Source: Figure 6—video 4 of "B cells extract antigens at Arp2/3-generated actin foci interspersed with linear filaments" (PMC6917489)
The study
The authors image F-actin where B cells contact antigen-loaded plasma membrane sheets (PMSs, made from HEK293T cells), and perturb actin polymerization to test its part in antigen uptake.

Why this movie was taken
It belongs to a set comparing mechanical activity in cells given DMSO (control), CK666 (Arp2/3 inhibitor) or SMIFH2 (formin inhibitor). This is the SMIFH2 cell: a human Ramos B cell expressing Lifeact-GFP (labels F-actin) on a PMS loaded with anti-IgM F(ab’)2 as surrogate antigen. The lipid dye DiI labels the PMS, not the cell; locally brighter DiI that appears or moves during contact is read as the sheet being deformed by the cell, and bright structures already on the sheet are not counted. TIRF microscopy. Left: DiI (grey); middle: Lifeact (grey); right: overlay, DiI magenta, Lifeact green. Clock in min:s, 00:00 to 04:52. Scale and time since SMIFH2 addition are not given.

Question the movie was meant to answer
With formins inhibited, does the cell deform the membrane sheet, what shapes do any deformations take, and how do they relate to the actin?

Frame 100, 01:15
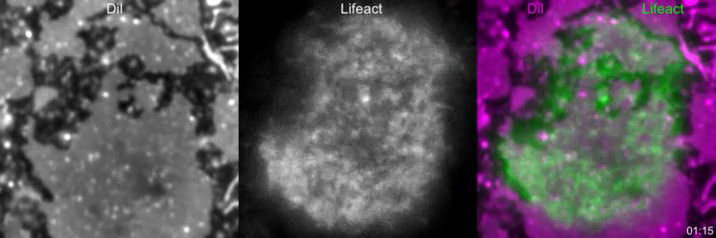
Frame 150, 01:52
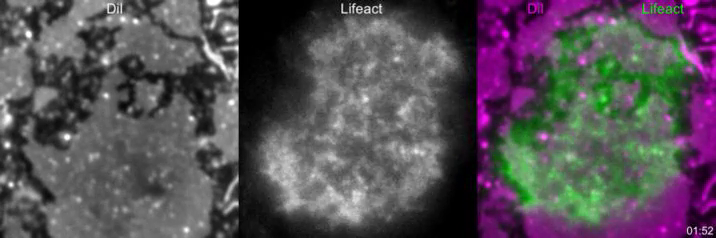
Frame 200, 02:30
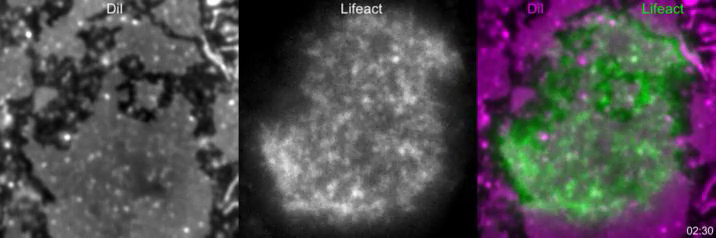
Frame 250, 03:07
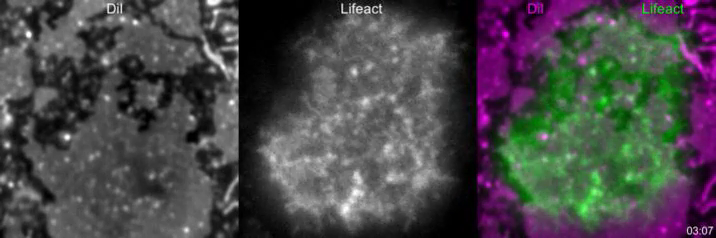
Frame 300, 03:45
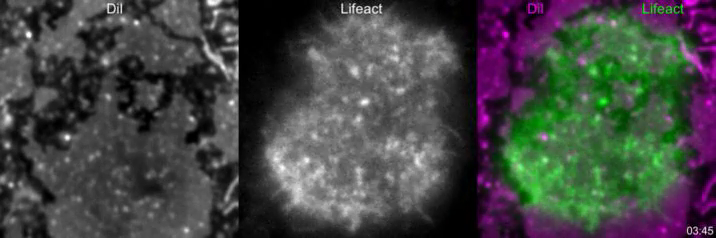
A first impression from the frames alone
Tears link into a ring that cuts out an island of antigen-bearing sheet. Separate holes open and join into a curved chain by about 02:06, leaving an island almost ringed by gaps, and the last linking strips keep thinning to the end. A smaller ring-like gap with membrane inside already exists just above at 00:00, so the ring form repeats. Antigen uptake is usually thought of as small invaginations; cutting loose a whole patch would be another way for membrane to come free. The island is not seen to leave, so removal is not shown. Shear concentrated along a rim, local actin ring activity, or holes joining through weak membrane could each give this.

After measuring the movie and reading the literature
B cell tears nearly ring a membrane patch
Under this one B cell, gaps already present in a torn membrane sheet lengthened in steps until they almost surrounded a patch about two micrometres wide, but the patch stayed attached by a strand and did not move or shrink, and one drug-free control cell showed a similar curved tear.

What could not be tested comes first: no movie has a DiI sheet without a cell or without anti-IgM, none inhibits myosin directly with DiI, and antigen is not shown. The cause of tearing is therefore inferred.

The sheet does tear under this one cell, but the 'ring' is mostly inherited. Sheets are made by sonicating cells on poly-L-lysine glass, and this one is perforated at 00:00. Of the rim around the future island, 64% is already gap. Two necks, at left and bottom, are lost by frame 164 (about 02:03), giving 94-99% closure afterwards. The first reader's timing is right.

The end differs. One strand beside an old bright spot persists. The strongest connection falls to 0.60 by frame 164, partly recovers, and is 0.60 late on, so the links do not keep thinning. The island keeps its area (3.48 um2) and place. The upper ring predates the movie. Only 38% of newly lost area belongs to the ring.

Two of four tears end abruptly, within a few seconds or less; two are slower, and all lose contrast slowly beforehand. Images are stored in pairs about 1.5 s apart, so finer timing is not possible.

Does the cell do it? In this movie and the untreated one, sheet under the cell loses several-fold more area than far sheet. In the CK666 movie it does not, per area, though little gap edge lies under that cell; in DMSO too little far sheet remains. Support is therefore 2 of 4 movies, and I lowered my confidence.

Actin shows no cutting ring. Lifeact is high at 1 of 4 tears, where a stable focus sits, and low at 3 of 4; ring and island carry similar Lifeact.

The tearing is not specific to SMIFH2. One DMSO cell lengthens a slot around a tab, the untreated cell widens gaps, and in CK666 an outer edge retreats.

The paper's passages read do not mention tearing; Fig. 6G shows this cell with holes, unremarked, at one early time. Linked ruptures at pinned sites are known in cell-free bilayers, and B cells are known to load substrates. What remains new is only stepwise tear linkage under a B cell, ring-like in one cell and tab-like in another.

I conclude that cell-loaded fracture of a pre-damaged sheet is most likely (about 65%). Cutting out a patch as antigen uptake is not supported.

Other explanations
1) Cutting out a patch as a route of antigen removal: about 7%. For: rim nearly closed, under the cell. Against: rim mostly pre-existing, island static, bridge persists, 62% of tearing elsewhere. Antigen was not imaged. 
2) Actin ring or invadosome-like activity guiding the rim: about 5%. For: a stable focus near the left limb and high Lifeact there, 1 of 4 tears. Against: low Lifeact at 3 of 4; ring/contact ratio 1.0-1.2, as for the island at 0.95-1.2. 
3) Failure of a weak sheet without cell force (light, chemistry, relaxation at defects): about 18%. For: CK666 far loss per area is not lower than under the cell, and DMSO cannot be tested; simulated supported bilayers fail at pinned sites. Against: main and untreated movies lose several-fold more under the cell per area. 
4) Membrane lifted out of TIRF rather than lost: about 4% as sole cause. For: no displaced bright rim, so lipid may have gone upward. Against: lasting, as dark as old gaps. TIRF cannot separate lifting from removal. 
5) Bleaching, focus or drift: <2% for the openings themselves; sheet beside them stays steady during the drops. It may explain the slow loss of contrast before them.

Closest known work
Nearest opened: PMC5102442, supported double-bilayer ruptures that nucleate at pinned sites, merge, and leave threads. Same: linked holes and threads at fixed spots. Different: no cells; distal lipid bilayer. 
PMC6599028 (opened): B cells exert myosin-driven peripheral and local protrusive forces on antigen gels. Same: a possible force source. Different: gels, no tearing. 
PMC5986709 (opened by passage): B cells on membrane sheets need myosin IIa for efficient uptake; no tearing in passages returned. 
PMC12107191 (opened by passage): force-dependent extraction from bilayers; 'rupture' there is of DNA tethers. 
PMC8121067 (opened by passage): SMIFH2 lowers traction at 30 uM, myosin 2A IC50 about 50 uM; this study used 20 uM, so myosin may be partly affected. 
PMC2806835 (search abstract only): T and B cells take membrane fragments from presenting cells. 
LEFT AS NEW: only the observation of stepwise tear linkage in a cell-derived sheet under a B cell (ring-like in 1 SMIFH2 cell, tab-like in 1 DMSO cell). Natkanski 2013 and Nowosad & Tolar 2017 (method papers) were not opened and could already mention it.

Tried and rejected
Island shrinking or lifting: area and position constant. Complete severing or steady thinning: a bridge stays near 0.6 contrast, close to the blur limit, and the path partly recovers. Lifeact at openings: high in 1 of 4, low in 3 of 4. Lipid piling up beside fresh tears: 0 of 3. Upper ring as a repeat: predates the movie. SMIFH2 specificity: gap growth also in DMSO and untreated cells. Excess loss under the cell as a general rule: 2 of 4 movies for, 1 against per area, 1 untestable. Tear timing finer than about 1.5 s: images are stored in pairs. Rates between drugs were not compared, as thresholds respond to bleaching and DMSO drifts about 10 px. Ten literature searches found no report of B cells tearing membrane sheets; a limited search.

